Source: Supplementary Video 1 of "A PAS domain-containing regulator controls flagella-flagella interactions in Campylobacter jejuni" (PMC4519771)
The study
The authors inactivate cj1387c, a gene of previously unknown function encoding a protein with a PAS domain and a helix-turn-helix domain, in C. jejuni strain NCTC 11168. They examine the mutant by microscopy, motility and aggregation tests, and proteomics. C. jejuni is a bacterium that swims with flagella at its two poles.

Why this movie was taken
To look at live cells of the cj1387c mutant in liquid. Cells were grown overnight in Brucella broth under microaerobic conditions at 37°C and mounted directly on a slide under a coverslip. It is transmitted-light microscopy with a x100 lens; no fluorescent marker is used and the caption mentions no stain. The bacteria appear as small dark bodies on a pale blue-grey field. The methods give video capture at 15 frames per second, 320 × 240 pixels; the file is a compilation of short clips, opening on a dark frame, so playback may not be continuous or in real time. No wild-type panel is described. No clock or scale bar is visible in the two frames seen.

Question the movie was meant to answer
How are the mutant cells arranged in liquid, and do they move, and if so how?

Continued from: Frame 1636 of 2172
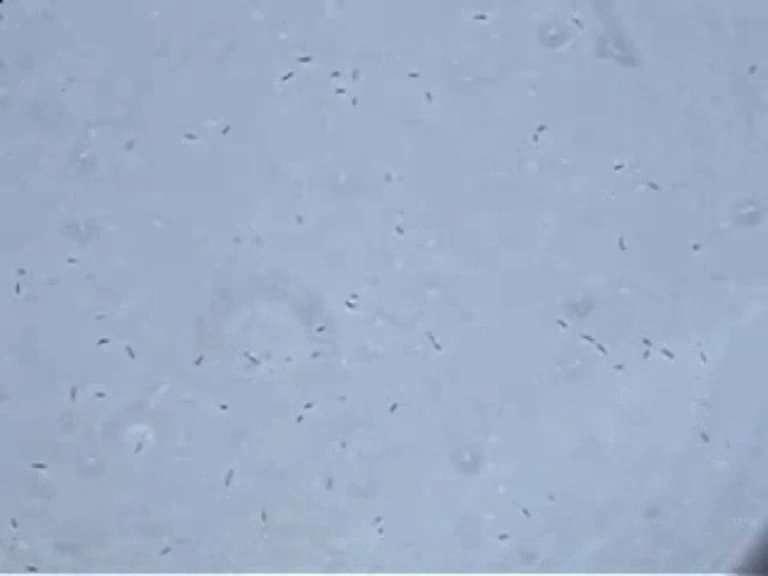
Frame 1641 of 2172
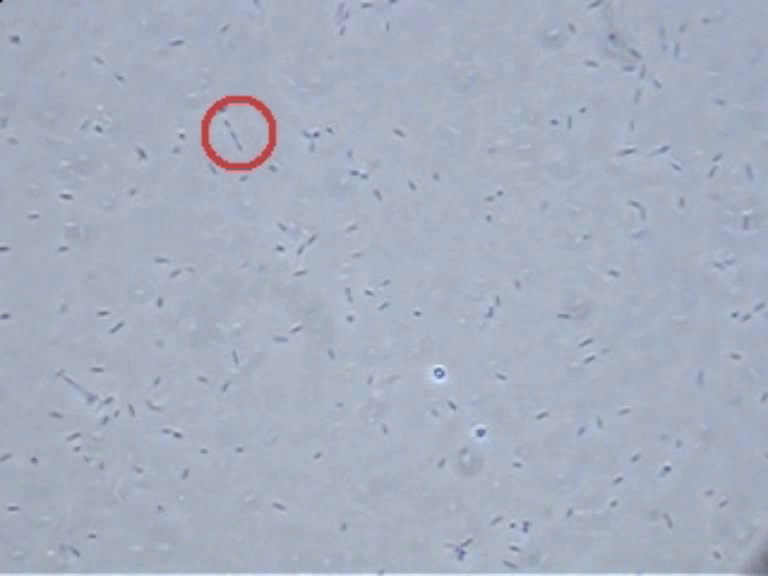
The mutant cells now appear in a much denser field, where single rods still predominate but elongated forms are easier to find. The film has cut to another area or preparation, so the jump in cell number, about threefold, is not growth. The circled body is thin, nearly straight and between three and four times as long as a typical single rod. It could be a filament or a chain of daughters still joined end to end, since any constriction is too fine to resolve in the still. A longer, thin form at the lower left and a curved one at the upper right also fit delayed separation or filamentation, though overlapping neighbours are possible.

Small knots of several cells, including one near the bottom, show more contacts than before, but crowding alone would raise chance meetings. Two round, haloed bodies may be coccoid cells, which ageing or oxygen-stressed C. jejuni can form, or debris. Motility cannot be judged just after the cut.

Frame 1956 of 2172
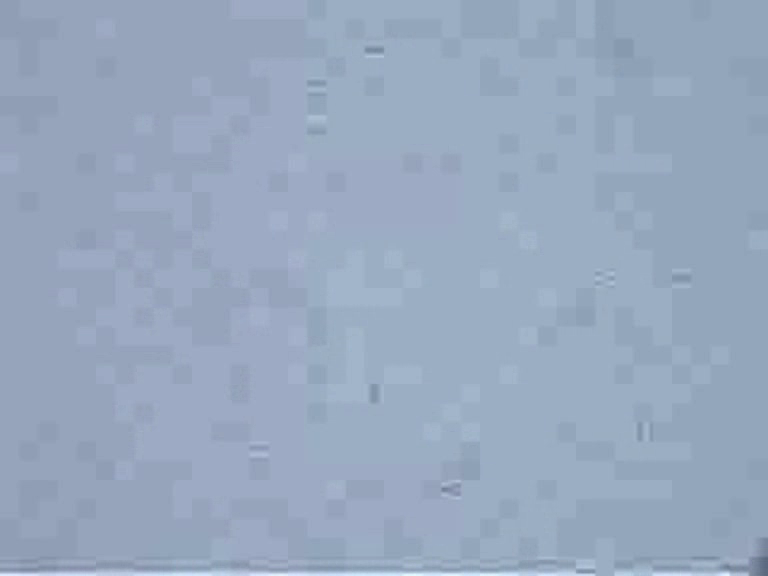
The long circled form is a chain of cells, and it swims. Once it moves, three dark segments separated by constrictions show along it, as expected when successive divisions begin to split a cell body but the daughters do not part. The chain keeps its length, a little under four single rods, and travels along its own axis: down, round a bend to the left, then back up, a full U-turn of some 35 cell lengths in about 100 frames (1745–1853). It bends only slightly at its joints. Neither flow nor Brownian motion would steer one body round such a path among neighbours going elsewhere, so flagella, probably those at the ends of the chain, are still working.

Other beaded, straight or kinked long forms also appear. Free single rods turn over independently, most likely by swimming, while two round, haloed bodies stay fixed, as attached coccoid cells or debris would. The knot near the bottom has dispersed, so crowding has not produced a lasting clump there.

A new clip, apparently of another area because the haloed bodies are missing, then circles about three rods in line, perhaps a looser chain. The latest view is corrupted by compression, so the vanished rods say nothing about the cells.

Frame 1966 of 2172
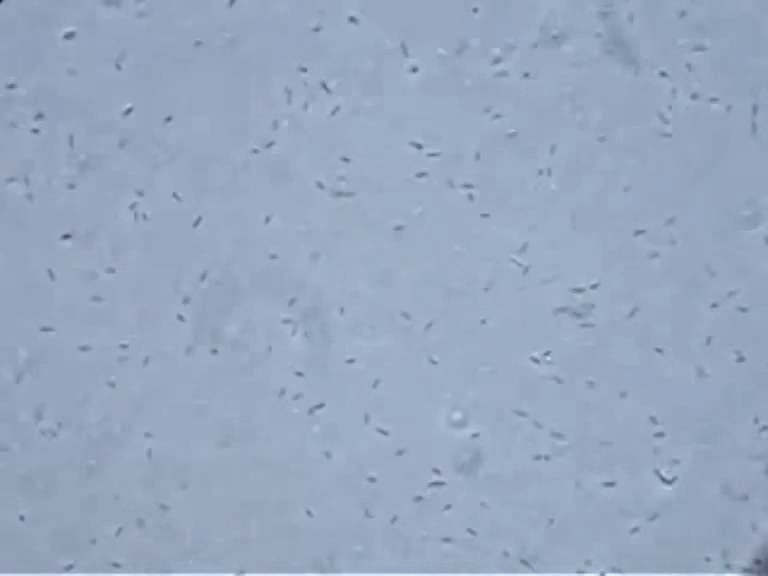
The circled row of three mutant rods moves off as a chain. Once the rods are visible again it has slid about four cell lengths to the right, along its own length, with the three cells still evenly spaced and in line. Daughters still joined after two rounds of division would travel this way, and the gaps between the dark bodies suggest narrow or pale junctions that the image does not resolve. Movement along the axis, while neighbours shift in other directions and a bright round body close to the row stays put, favours flagellar swimming over a current, though the interval is short. The brief loss of all rods was not biological.

Near the lower right, a bent pair changes from a V to a rounded arch with little net travel. That fits a flexible junction between sisters, though tilt could alter its outline. A small dark cell near the top also keeps its place, probably attached to the glass or debris. The loose group right of centre rearranges without growing, so lasting aggregation remains unsupported.

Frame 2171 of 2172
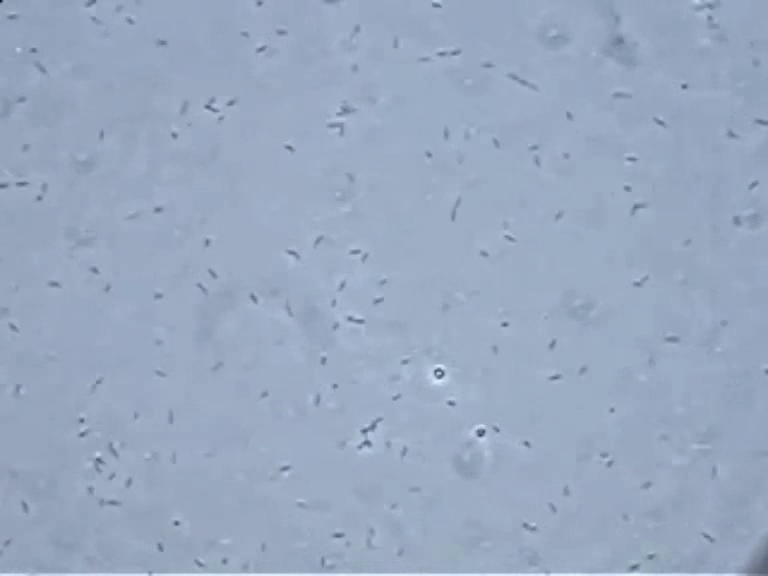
Chains of mutant cells swim and flex to the end of the film. The row of three circled last heads on down and right for about eleven more cell lengths by frame 1981, still in line, while a bright round body nearby drifts slowly the other way, so flow does not carry the chain.

The film then returns to the area with the two haloed bodies, and the last circled group is a chain of about three rods in line with one or two more angled at one end. After the hold it travels a dozen or so cell lengths while changing shape, from nearly straight to a V and then a curved, kinked line, until it meets other rods from about frame 2137 and becomes hard to tell apart (by about 2145). Such bending needs flexible joints between cells, as between daughters whose envelopes remain linked; a single rigid filament would not fold like this.

Below centre, a kinked knot of several rods stays near one place from the hold to the end while changing shape, so some contacts persist, perhaps anchored to the glass, though no large clump grows. The two round bodies never travel, consistent with attached coccoid cells or debris. Most cells remain single and are rearranged at each view. The mutant is thus motile singly and in chains, but tying the chains to cj1387c needs a wild-type comparison.

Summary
*Campylobacter jejuni* swims with ion-driven motors turning a flagellum at each pole, and a rod divides across its length, so daughters can stay joined end to end before parting. The mutant lacks cj1387c, whose product is plausibly a sensory regulator. After a dark opening and title (frames 1–100), its cells appear as mostly single rods scattered through broth. Each clip opens on a held still with a pair or chain circled, and the circled cells then move off together. Two widely spaced pairs arc away (201–233, 581–629), a closer pair swims out of the field (833–881), one pair wheels round more than twice (1097–1237), and another swims two full circles (1473–1633). In a denser field, a three-segment chain makes a U-turn (1745–1853), a row of three swims in line (1957–1981) and a chain bends as it travels (2105–2145). Single rods also move independently, and a few cells stay fixed, probably on the glass. The jump in density was a cut, not growth. No large clump formed.

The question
The movie answers it well for movement. Mutant cells live mainly singly, with a minority in end-to-end pairs and short chains; in the sparser clips, close end-to-end neighbours exceed chance by less than one pair per view of roughly 35 to 55 cells. Both singles and chains move. Chains travel up to about 35 cell lengths along smooth, directed paths with their spacing kept, while neighbours go elsewhere or stay still, so current and Brownian motion are poor explanations and flagellar swimming is very likely. The flagella themselves, absolute speed and reversals are not resolved. Without wild type, nothing here can be assigned to loss of cj1387c.

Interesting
First, chains swim. In other work, *C. jejuni* lacking the amidase AmiA forms unseparated chains but has no flagella and cannot swim [PMC6767375], so incomplete separation here leaves propulsion intact. How several cells' flagella are coordinated is unknown. I am confident that the chains are linked, less so by what. Labelled flagella and membrane dye, in wild type, mutant and complemented strains, would show this.

Second, two of the circled pairs, and a third seen at frames 441–477, keep a gap of about two cell lengths between their bodies. A pale or dead middle cell, or entangled flagella, could bridge it; confidence in either is low. Phase contrast with electron microscopy, and a flagellum-less double mutant, would separate them.

Third, paths often curve, with one pair circling twice (1473–1633). Swimming close to glass bends paths in *E. coli* [PMC4438609], but a bent chain could also steer itself. Tracking at known depth, straight against bent chains, would decide.

